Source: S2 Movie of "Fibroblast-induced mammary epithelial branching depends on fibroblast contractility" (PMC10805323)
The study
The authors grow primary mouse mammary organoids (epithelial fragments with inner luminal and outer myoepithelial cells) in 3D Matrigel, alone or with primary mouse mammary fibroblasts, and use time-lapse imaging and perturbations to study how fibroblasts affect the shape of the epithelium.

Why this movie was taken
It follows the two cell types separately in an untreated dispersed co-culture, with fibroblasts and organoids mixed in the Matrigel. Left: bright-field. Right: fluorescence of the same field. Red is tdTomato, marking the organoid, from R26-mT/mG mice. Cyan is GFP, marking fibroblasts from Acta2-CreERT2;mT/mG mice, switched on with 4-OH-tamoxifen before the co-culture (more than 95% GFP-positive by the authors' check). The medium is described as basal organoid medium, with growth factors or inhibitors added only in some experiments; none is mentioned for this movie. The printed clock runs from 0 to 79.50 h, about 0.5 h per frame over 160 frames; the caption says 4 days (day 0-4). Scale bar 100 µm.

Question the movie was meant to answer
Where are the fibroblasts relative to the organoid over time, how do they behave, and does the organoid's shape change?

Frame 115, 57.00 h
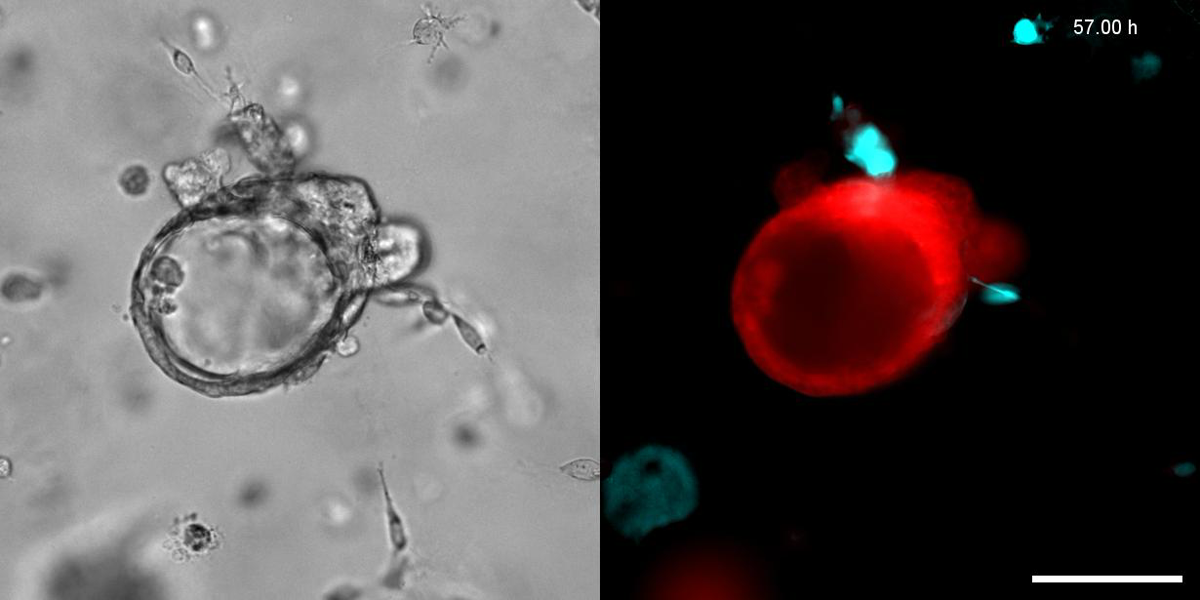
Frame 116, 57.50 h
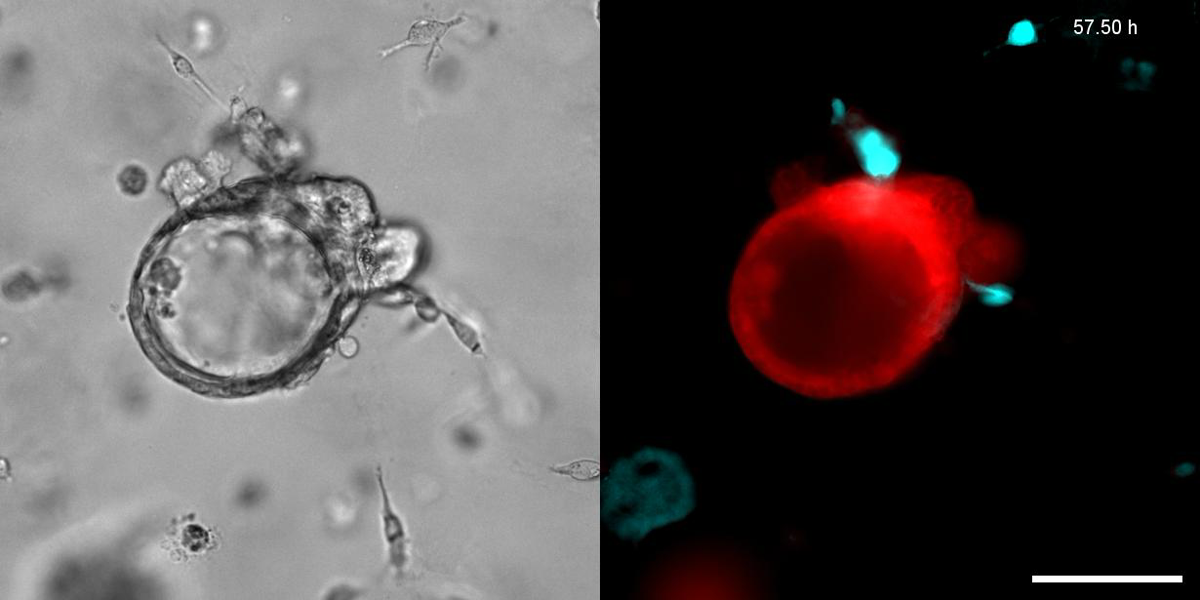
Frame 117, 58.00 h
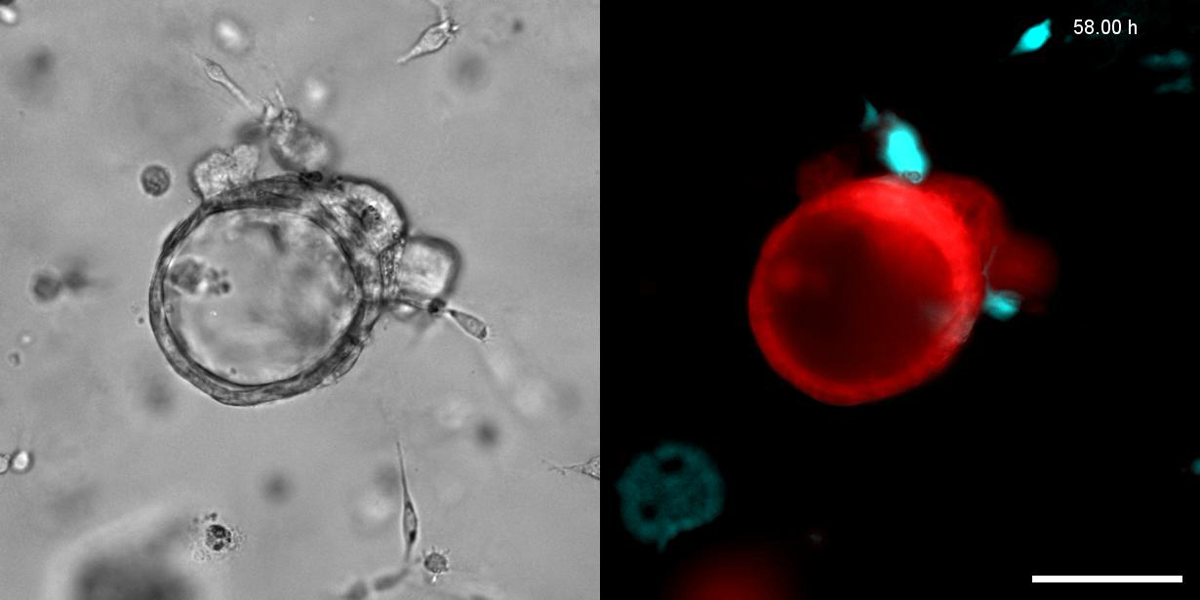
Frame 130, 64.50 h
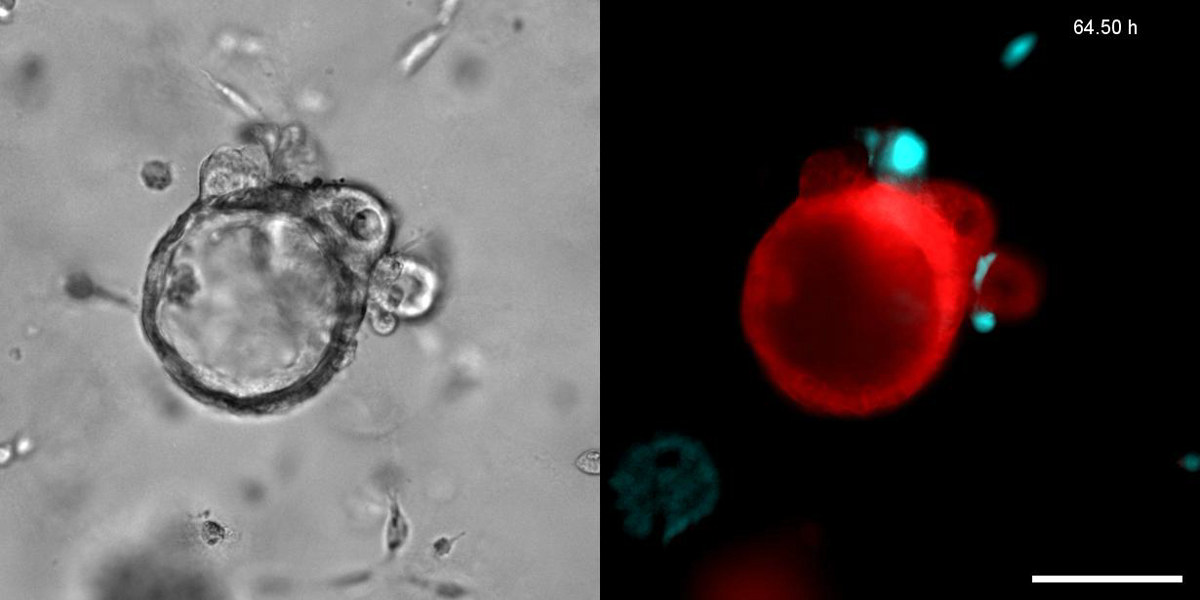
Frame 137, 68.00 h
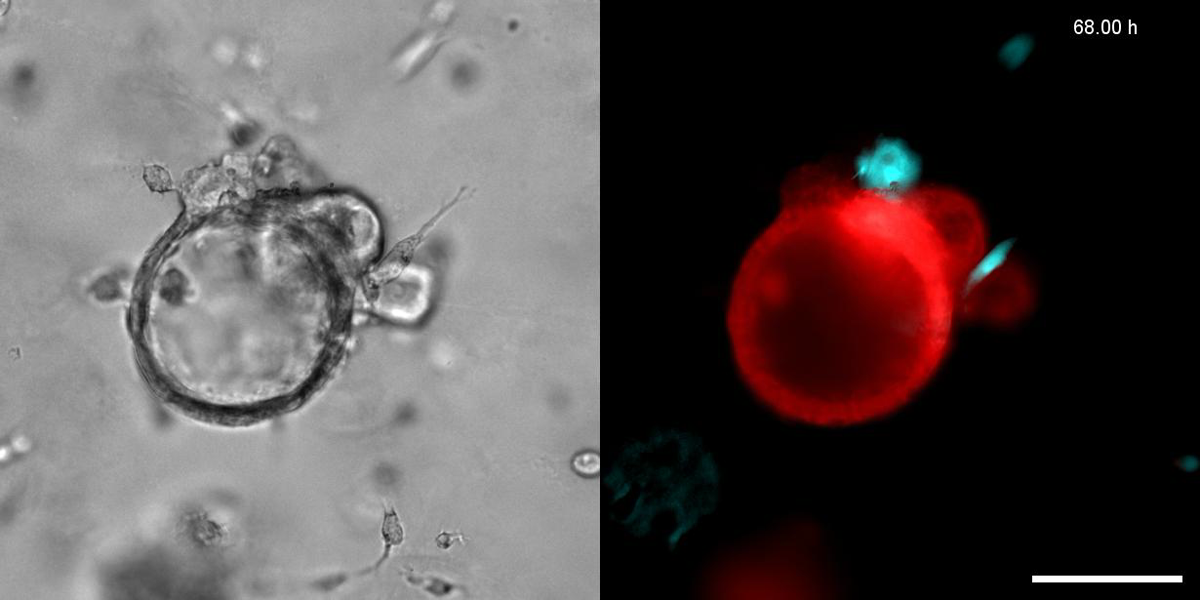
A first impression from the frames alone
A fibroblast docks, threads through the epithelial groove and leaves on the other side. Seen: a GFP-positive cell docks at the lobe base at 58 h, sends a fine process along the fold, becomes a triangle and then a strip with a small round rear body, and by 68 h is a spindle leaning out of the far side. The lobe stays short and round during and after transit. Inference: the fold may act as a confined track with adhesive walls, or the cell may deepen the fold as it passes. A fibroblast that transits a bud neck, rather than staying as a fixed ring, would mean that fold constriction can be transient and shared by successive cells.

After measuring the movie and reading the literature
One fibroblast crosses a bud neck
In one movie, a single connective-tissue cell that had already sat beside a bud of mammary tissue for about 17 hours stretched across the base of the bud, moved its body to the opposite side and stayed there, with no narrowing of the neck that could be measured.

Tests that would settle the meaning cannot be run here: this is one widefield plane, without nuclear marker or perturbation. The count is one crossing, by one cell, at one neck; the only comparable labelled cell, in S5, did not cross.

In the paper, fibroblasts gather at the necks of mammary branches and are thought to squeeze them. Fixed images show loops round necks, which suggests a belt that stays put. The first reader saw a fibroblast go through a neck and leave.

The crossing is real in projection. At frames 117-134 (58-66.5 h) a GFP cell at the lower side of the outer lobe sends a process along the lobe/cyst junction; the upper part fattens, the lower body rounds up, drains and vanishes. The parts stay linked above background in 19 of 19 frames, though barely at frame 130. Signal moves from 930/1 to 15/1201, most of the last step within about an hour. The strong overall anticorrelation is partly shared trend: stepwise it is weak, and the total drifts. One cell is still the best reading.

Three parts of the story change. The cell did not arrive at 58 h: it touched the lobe at about 41 h and slid to the base by 47-48 h. The apparent docking coincides with a 15 µm jump of the whole field. And the cell does not leave: its tail stays in the upper notch for the last 11.5 h.

The proposed meaning is weaker. With every entry kept, neck width is 68.9 px before, 68.5 during and 67.7 just after; it widens to 74.8 at frames 150-160, too late to assign to the crossing. So nothing shows that the passage deepened the fold. Nor was the neck empty: a granular cell was there already and a spindle without visible GFP joined meanwhile. Those cells, or a fold that has set, may hold the neck; this is inference. Blocking contractility on day 3 makes branches retract in the paper.

The paper's Fig 3A prints this cell on the lower side at day 3 and the upper side at day 4 without remark, and calls contacts "highly dynamic". Slow entry and fast release are known for cells passing pores. What is new is the track between two printed snapshots: a single example of ordinary mesenchymal migration at a bud neck. Confocal stacks scored over many necks would show whether it is general.

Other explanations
1. Two cells, one fading below while another brightens above. For: thin link at 128-130; opposite trends alone give a strong r, and stepwise correlation is weak. Against: link above background in 19 of 19 frames, and most of the lower signal goes in 1 h while the upper gains. About 8%.
2. Stage jump, drift or lobe rotation. For: 23 px field jump at 117. Against: transfer follows the jump, with steady registration at 118-124, and the cell changes shape. It explains part of the apparent docking, not the crossing. About 5%.
3. The cell passes over or under the neck, outside the groove. Not excluded by one widefield plane. About 45-50%, compatible with the best explanation.
4. The cell constricts or deepens the fold. No narrowing during transit; the later widening (frames 150-160) comes at least 6.5 h after, while the lobe grows and rotates, and cannot be assigned. About 8%.
5. Division or debris. One spindle remains and nothing GFP-positive stays below. Under 3%.

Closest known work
Nearest, opened: PMC10805323 (source). Same: system, this very movie, fibroblasts at necks, "highly dynamic" contacts, and day 3/day 4 snapshots with the cell on either side. Left as new: the continuous track of one cell between those two snapshots, and that the neck does not narrow during it.
PMC6627020 (opened): HT1080 fibrosarcoma cells in collagen and microdevice pores deform slowly, then release the rear with a speed burst. Same: slow then fast passage. Differs: tumour cell, artificial pores, nucleus imaged.
Abstract only: PMC11338266, cancer-cell nuclei in hydrogel channels; PMC2995739, fibroblast guidance on nano-grooves; PMC10300433, embryonic mammary tips, about epithelial cells.
Searches 25, 26, 34, 35, 36 showed no fibroblast transiting an epithelial bud neck; they cover openly licensed titles and abstracts only.

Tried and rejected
- First neck-width measure: fits locked on to the cyst flank; discarded for notch-to-notch, which still misplaces notches in some frames. An earlier draft left out poor entries; all are now kept, which reveals the late widening.
- Signal exchange as proof of one cell: downgraded after the stepwise test.
- Template matching at frame 117: unreliable for the spindle and dark round cell (r about 0.49).
- A second labelled transit in S5: none seen. S1 and S4: single cells cannot be followed on the epithelium.

